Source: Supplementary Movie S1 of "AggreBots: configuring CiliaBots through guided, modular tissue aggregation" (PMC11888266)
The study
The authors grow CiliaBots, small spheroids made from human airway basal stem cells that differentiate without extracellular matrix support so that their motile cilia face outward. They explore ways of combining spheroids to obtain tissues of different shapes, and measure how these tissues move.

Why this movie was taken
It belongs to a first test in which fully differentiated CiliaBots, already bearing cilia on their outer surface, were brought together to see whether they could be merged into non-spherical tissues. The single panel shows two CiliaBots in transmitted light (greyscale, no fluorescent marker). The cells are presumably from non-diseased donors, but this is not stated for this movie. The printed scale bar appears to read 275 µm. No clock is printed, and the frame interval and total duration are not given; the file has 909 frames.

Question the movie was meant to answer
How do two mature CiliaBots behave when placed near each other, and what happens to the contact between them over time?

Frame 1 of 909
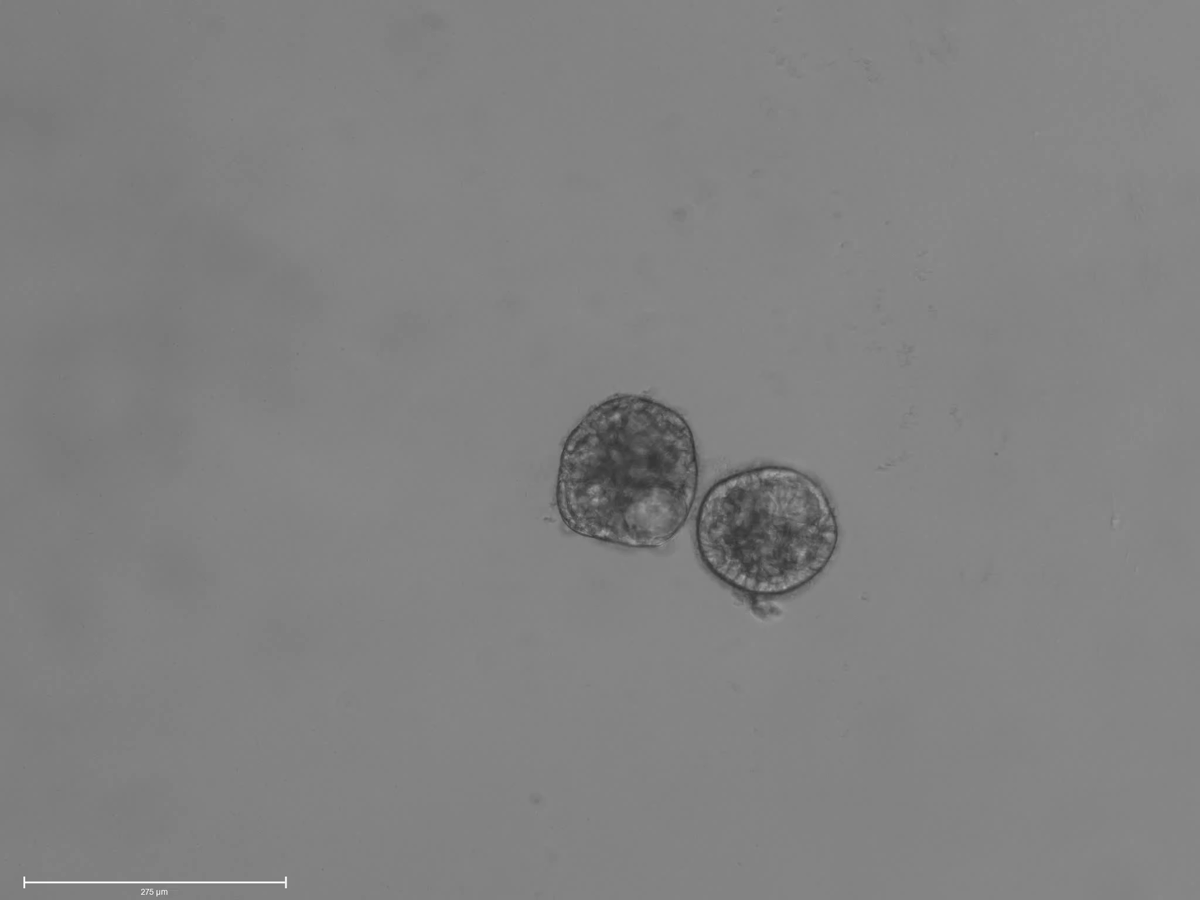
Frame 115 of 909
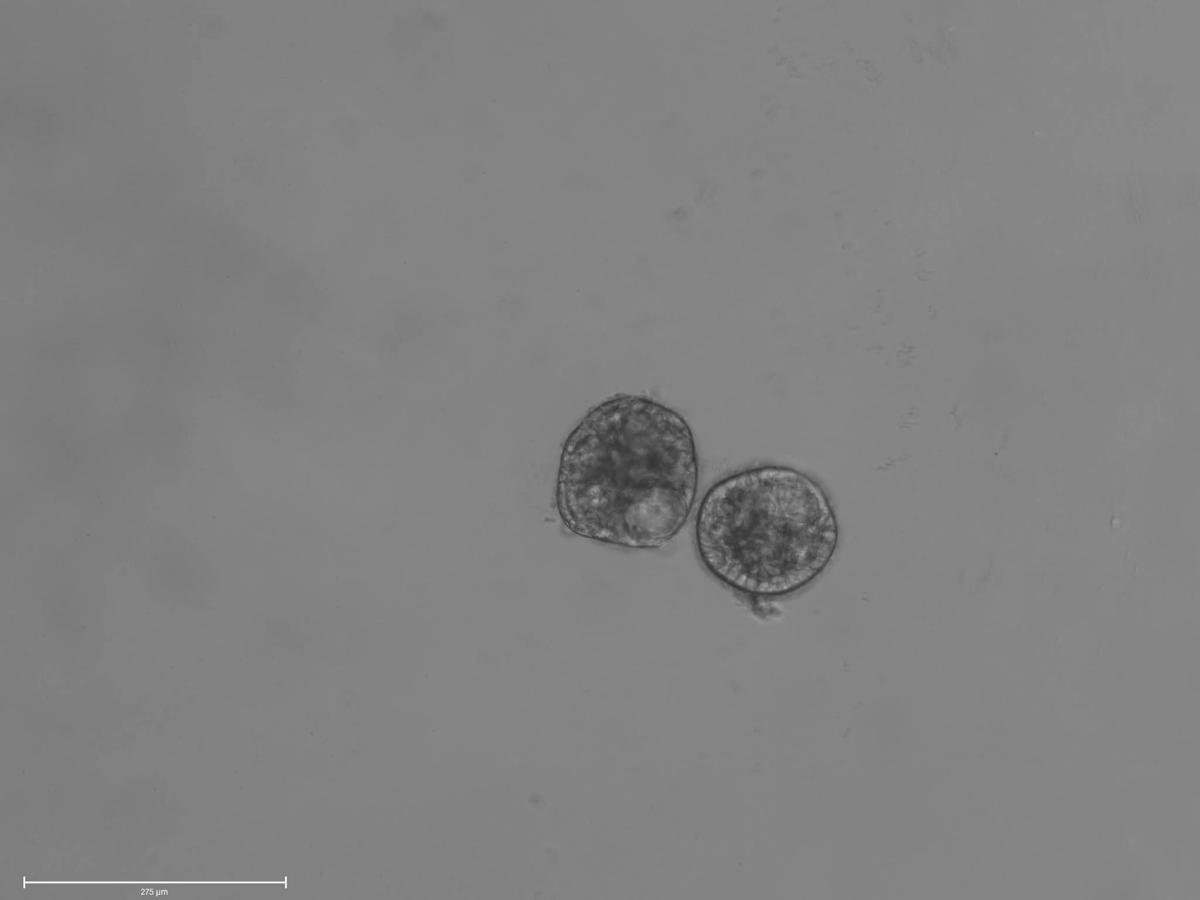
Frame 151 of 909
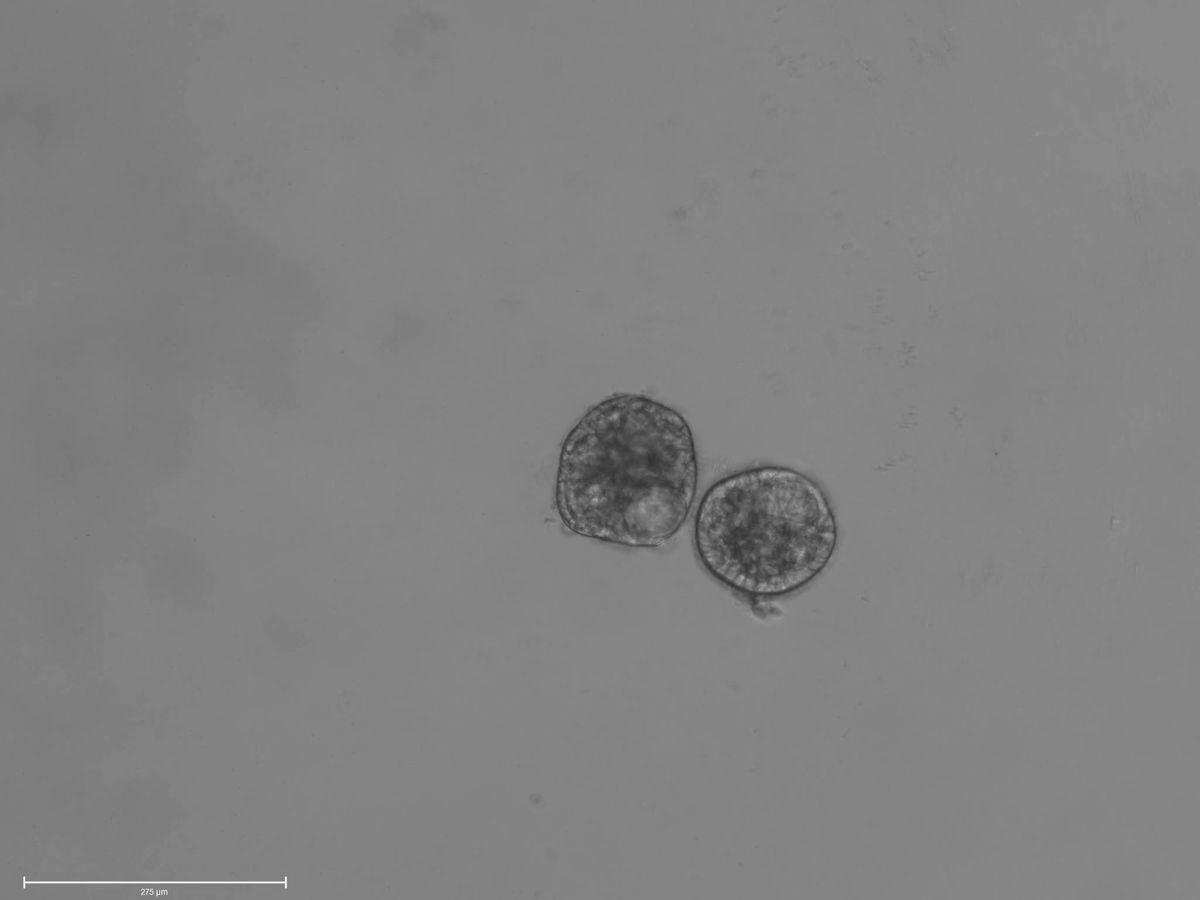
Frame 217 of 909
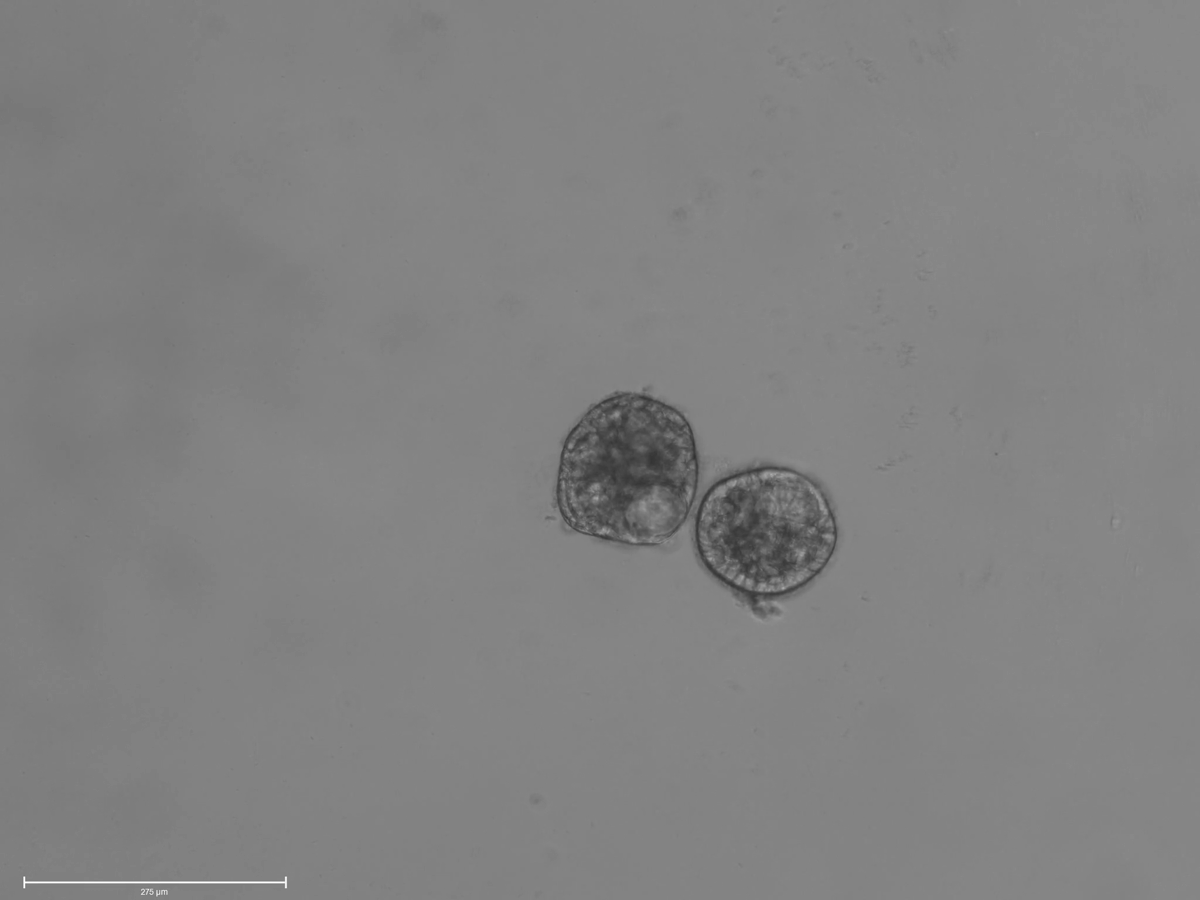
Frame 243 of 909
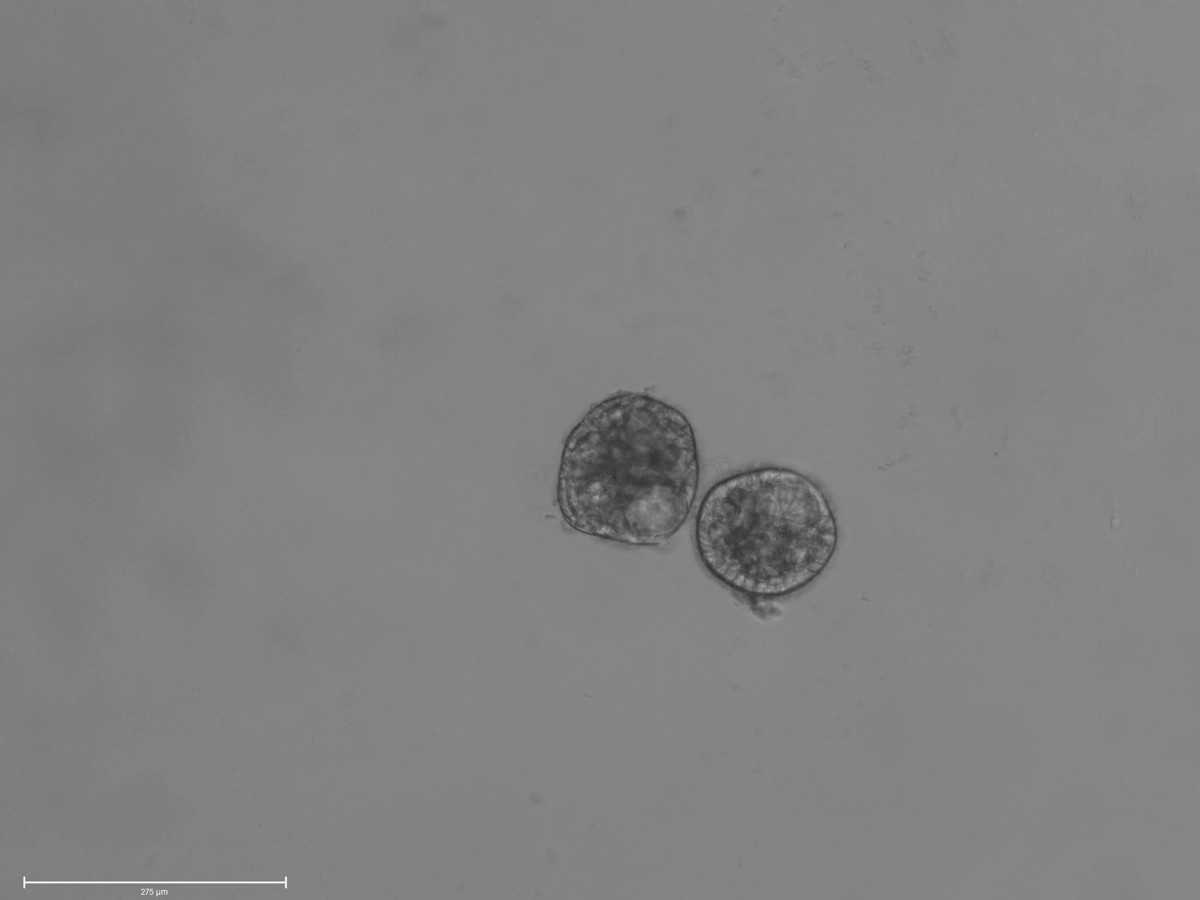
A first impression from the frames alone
A constant gap that transmits pushes along the joining line but not across it. Seen and measured in the notes: the two edges stay about 11 µm apart all movie, the bodies tremble by about 0.2 µm in step along the line joining them, yet the rounder one slides about 7 µm sideways along its neighbour. Known: airway cilia are several micrometres long, so the gap could hold one or two ciliary layers. Inference: the facing coats, mucus or trapped fluid act like a lubricated bearing that carries compression and little shear. If real, this would be a physical barrier to fusion, separate from the lack of apical adhesion sites. A constant gap with no confinement is unexpected for two free bodies, so something must also hold them together, perhaps inward flow, a mucus film or simple resting on the dish.

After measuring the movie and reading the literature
Unfused ciliated spheroids jiggle freely but barely slip
In the one filmed pair of mature cilia-covered human airway spheroids, which the authors say repel each other, the two keep a steady 11 µm gap; their facing surfaces shake independently from moment to moment, yet over longer times move together with little slip, for a reason that is untested.

This is one pair in one movie, and the mechanism proposed below is untested: no cilia-arrested, mucolytic or bead experiment exists here, the frame rate is unknown, and the image of Fig. S1 could not be opened.

Mature CiliaBots carry beating cilia on their outer surface, and the authors say this repels neighbours and prevents stable contact. In the movie the two bodies never fuse, but they do not part either: their dark rims stay 10.7-11.0 µm apart in 7 of 7 epochs.

The first reader saw them tremble together along the joining line and took a sideways drift as sliding on a lubricated bearing. The tremble is real: fast axial motion of about 0.22 µm is shared with r=0.88-0.92 in 5 of 5 epochs, and pulls are followed as well as pushes. Fast sideways motion of the facing surfaces is nearly unshared (0.06), although the same tracker finds 0.98-0.99 between halves of one body. A plain fluid film would already give strong axial coupling, so that part is ordinary.

The slide is mostly a misreading. The centres shift by 6.5 µm, but the bodies turn 2.35 and 2.85 degrees while the line between them turns 2.40. Facing patches end displaced by 2.39 and 2.38 µm; whole-body fits leave 0.5-0.8 µm of slip. Surface correlation rises from none in the fastest band to 0.92 in the slowest, above null in 5 of 6 bands, and slip falls to a third of that for independent bodies. Mid-band rotations are opposed, like gears (-0.50).

A soft link of mucus or tangled cilia would do this, but several measurements count against a neat hinge: lever arms of 42 and 94 µm and least slip at 60-66 µm, unequal counter-rotation and 1.9 µm of slow slip, slow relaxation of slip and a broad correlation peak, and weaker coupling late on (0.73). No strand is visible. A slow current dragging both surfaces, or contact out of focus, remains possible.

What is left as new beyond the source paper and its published version is the fast/slow split and small net slip at a constant gap. Anthrobot work already shows that ciliated airway biobots can aggregate and fuse. Decisive tests: more pairs, immotile cilia, mucolytic, and beads in the gap.

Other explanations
(1) Slow common driver: a ciliary current through the gap or a mucus sheet dragging both facing surfaces, with independent fast tremble. For: needs no link, fits the slow relaxation and unequal rotations. Against: it must by chance leave little net slip. Plain swirl is disfavoured by counter-rotation, a jet is not. 0.3. (2) Direct contact out of focus, the gap being a projection. For: little slow slip. Against: rims do not visibly overlap; height not measured. 0.12. (3) Lubricated bearing as proposed. For: fast axial 0.90 with surface tangential 0.06; a plain film between equal unbounded spheres at 11 µm already predicts axial r about 0.97 with independent forces, though that model ignores the floor. Against: slow surface co-motion of 0.99 and the slide being mostly rotation. 0.13 as a full account. (4) Tracking leakage, stage motion or compression: far-half masks, split halves and background argue against it. <0.05.

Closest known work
Nearest: PMC11888266 (opened, source) and its published version PMC12467051 (opened by passage): same experiment, failed fusion attributed to repulsion. Left as new: the constant gap, the fast/slow split in surface coupling and the near absence of net slip, in one pair. PMC10811512, Anthrobots (opened by passage): ciliated airway biobots confined in a small dish aggregate and fuse into 'superbots', so joining of ciliated biobots is known; pair mechanics not found. PMC12376695 (opened by passage): merging during growth in Matrigel. PMC10300678 (opened by passage): squirmer theory with near-field torques and cluster stability; no elastic link found. PMC8097322 and PMC5349612 (abstracts in search only): organoid fusion; adhesion read from rotation of rolling single cells.

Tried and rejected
First automatic gap search (0.12 µm) failed because the rim finder jumped to the neighbour; discarded. 'The pair turns as one rigid body' holds at the end points only: mid-movie the left turns +1.6 and the right -0.9 deg relative to the line. Internal churning posing as rotation: rim and interior agree (slow r 0.99-1.00, largest difference 0.38 deg). Tremble frequency not interpreted: frame rate unknown, aliasing possible. Gap kymograph shows changing texture but no resolvable strand. A fused-AggreBot control was not tracked; halves of single bodies served instead.

